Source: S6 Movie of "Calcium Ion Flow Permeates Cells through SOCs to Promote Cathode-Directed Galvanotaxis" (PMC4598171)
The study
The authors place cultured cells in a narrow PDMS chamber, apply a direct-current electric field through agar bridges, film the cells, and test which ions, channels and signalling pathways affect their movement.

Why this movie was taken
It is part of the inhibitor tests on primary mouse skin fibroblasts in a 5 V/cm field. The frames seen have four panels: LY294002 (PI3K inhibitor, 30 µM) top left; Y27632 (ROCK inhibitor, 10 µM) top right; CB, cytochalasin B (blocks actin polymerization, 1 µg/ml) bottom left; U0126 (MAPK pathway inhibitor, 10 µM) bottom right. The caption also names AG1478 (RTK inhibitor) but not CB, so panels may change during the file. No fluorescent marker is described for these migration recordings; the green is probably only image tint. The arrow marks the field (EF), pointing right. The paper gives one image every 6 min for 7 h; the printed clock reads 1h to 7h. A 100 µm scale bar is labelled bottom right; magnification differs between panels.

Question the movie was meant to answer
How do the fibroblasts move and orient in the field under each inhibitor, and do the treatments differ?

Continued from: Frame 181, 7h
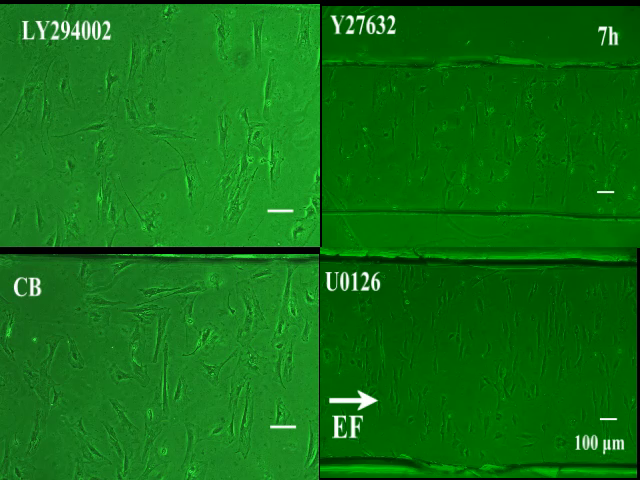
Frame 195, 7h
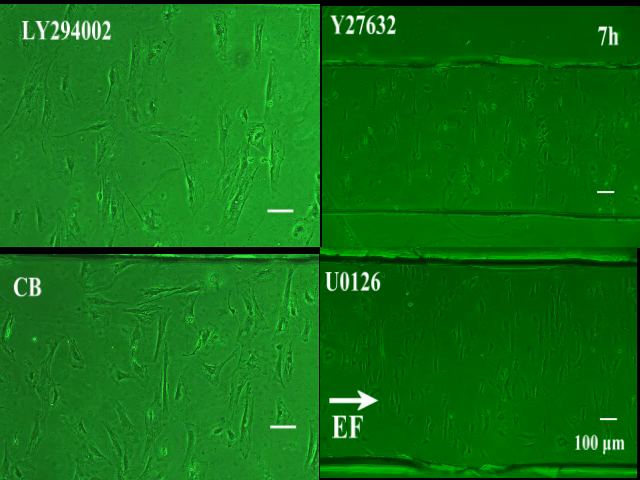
The fibroblasts under LY294002 keep reshaping. The upright spindle above the polygonal cell draws in its lower tail to become a compact oval, so its elongation was temporary. The polygonal cell gathers around a darker centre, with the same two small, bright, round bodies below it as before; these could be blebs, detached fragments or loosely attached cells, and nothing shows that they are daughters. The crowded cells below lengthen and flatten along their steep axis. In the lower right corner the older, flat neighbour rounds up into a clearer oval, while the cell that had blebbed lies partly beyond the edge of view.

Elsewhere in that panel, a small upper cell trails a curved tail, while the central cell becomes fainter and broader, still along the field. Protrusion and retraction therefore continue with PI3K inhibited, but net cathodal travel has dropped to under 2 µm/h.

Cytochalasin-treated cells change little. U0126 cells stay crosswise and still advance at about 7 µm/h, and Y27632 cells, many of them slender and crosswise, at about 12 µm/h, so direction is held to the last hour in both.

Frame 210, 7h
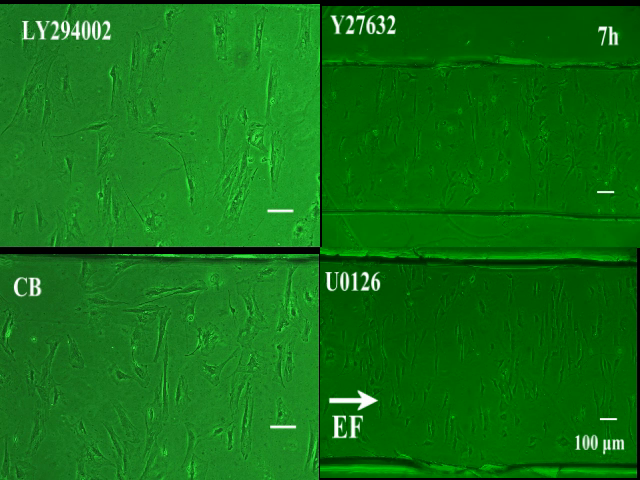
The fibroblasts are still renewing their processes at 7 h, and under Y27632 several slender cells right of mid-channel become longer and clearer at right angles to the field. Near the lower wall there, an arched, branched cell reworks its thin extensions. The crosswise axis is therefore still being built with ROCK inhibited, so the pause around 4 h was not a steady decline, though slightly changing contrast may exaggerate the gain. The population also still moves toward the cathode, at about 11 µm/h.

Under LY294002, the small upper cell swings its curved tail straight, so that body and tail form one slender, crosswise spindle. Pulling against an anchored tip would straighten a slack tail in this way. The central cell narrows but still follows the field, and the long-tailed cell keeps its tail; net cathodal travel is only about 1 µm/h. Under cytochalasin, the broad cell left of the tall one pulls in its margins, so contraction persists, but the cells stay in place. U0126 cells remain crosswise and advance at about 7 µm/h.

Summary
Fibroblasts hold their shape by balancing actin protrusion, adhesion and myosin-driven retraction; the field probably biases that balance at the cell surface. At the start, cells in all four panels were mostly attached, with mixed axes. From the second hour, Y27632 and U0126 cells turned crosswise and crawled toward the cathode. Y27632 cells averaged about 25 µm/h between 1 and 3 h and 10–15 µm/h later; U0126 cells averaged about 11 µm/h, slowing to about 7. LY294002 cells barely travelled at first, crept at 2–5 µm/h between about 2.5 and 6 h, then slowed again. Cytochalasin-treated cells stayed below 2 µm/h and nearly stopped. These averages include stationary features, so they understate the fastest cells. Walls and floor marks stayed fixed, which rules out stage movement.

Alignment grew in every panel. U0126 cells were strongly crosswise by 3 h, Y27632 cells paused around 4 h and then gained, LY294002 cells turned gradually, and many lower cytochalasin-treated cells became steep while several near the upper wall stayed along the field.

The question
Largely answered for movement and orientation, not for mechanism. Three populations move cathodeward, fastest under Y27632, then U0126, then LY294002; under cytochalasin travel is minimal although turning continues. Full ROCK or MEK–ERK activity is therefore probably not essential for reading direction, and actin assembly matters more for travel than for turning. In serum-fed 3T3 fibroblasts, Y27632 likewise raised speed, U0126 left direction intact but shortened displacement, and LY294002 weakened direction [PMC11231101]. In a separate recording from this study, untreated fibroblasts turned crosswise and moved cathodeward at about 3 µm/h over their first 7 h by the same measure, similar to LY294002 here. That was a different chamber and cell density, so it does not prove that LY294002 is without effect or that Y27632 accelerates. There is no untreated or field-free panel here, no proof that each drug hit its target, and no AG1478 panel.

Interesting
1. Many cells, especially under U0126, move broadside, toward the cathode while lying crosswise. Alignment and direction sensing may be separable, with protrusion along a cell's long flank. Moderate to high confidence for the movement; test the mechanism by tracking nuclei and imaging actin, with field reversal.

2. A lower-corner LY294002 cell retracted, rounded for about half an hour, blebbed into two parts around the fifth hour (between about 4 and 5 h of recording), and later spread again. Division is more likely than injury, with low to moderate confidence because the view cuts it off; the flat body beside it is a neighbour that drew in earlier. Test with a nuclear label and a caspase or membrane-integrity reporter, comparing field and drug alone.

3. Cytochalasin-treated cells turned with hardly any travel, except near the upper wall, where several kept their axis along the field. Wall contact, local field differences or starting orientation could hold them there. Low to moderate confidence; test by measuring orientation against wall distance with and without field, in wider channels, and with drug washout.

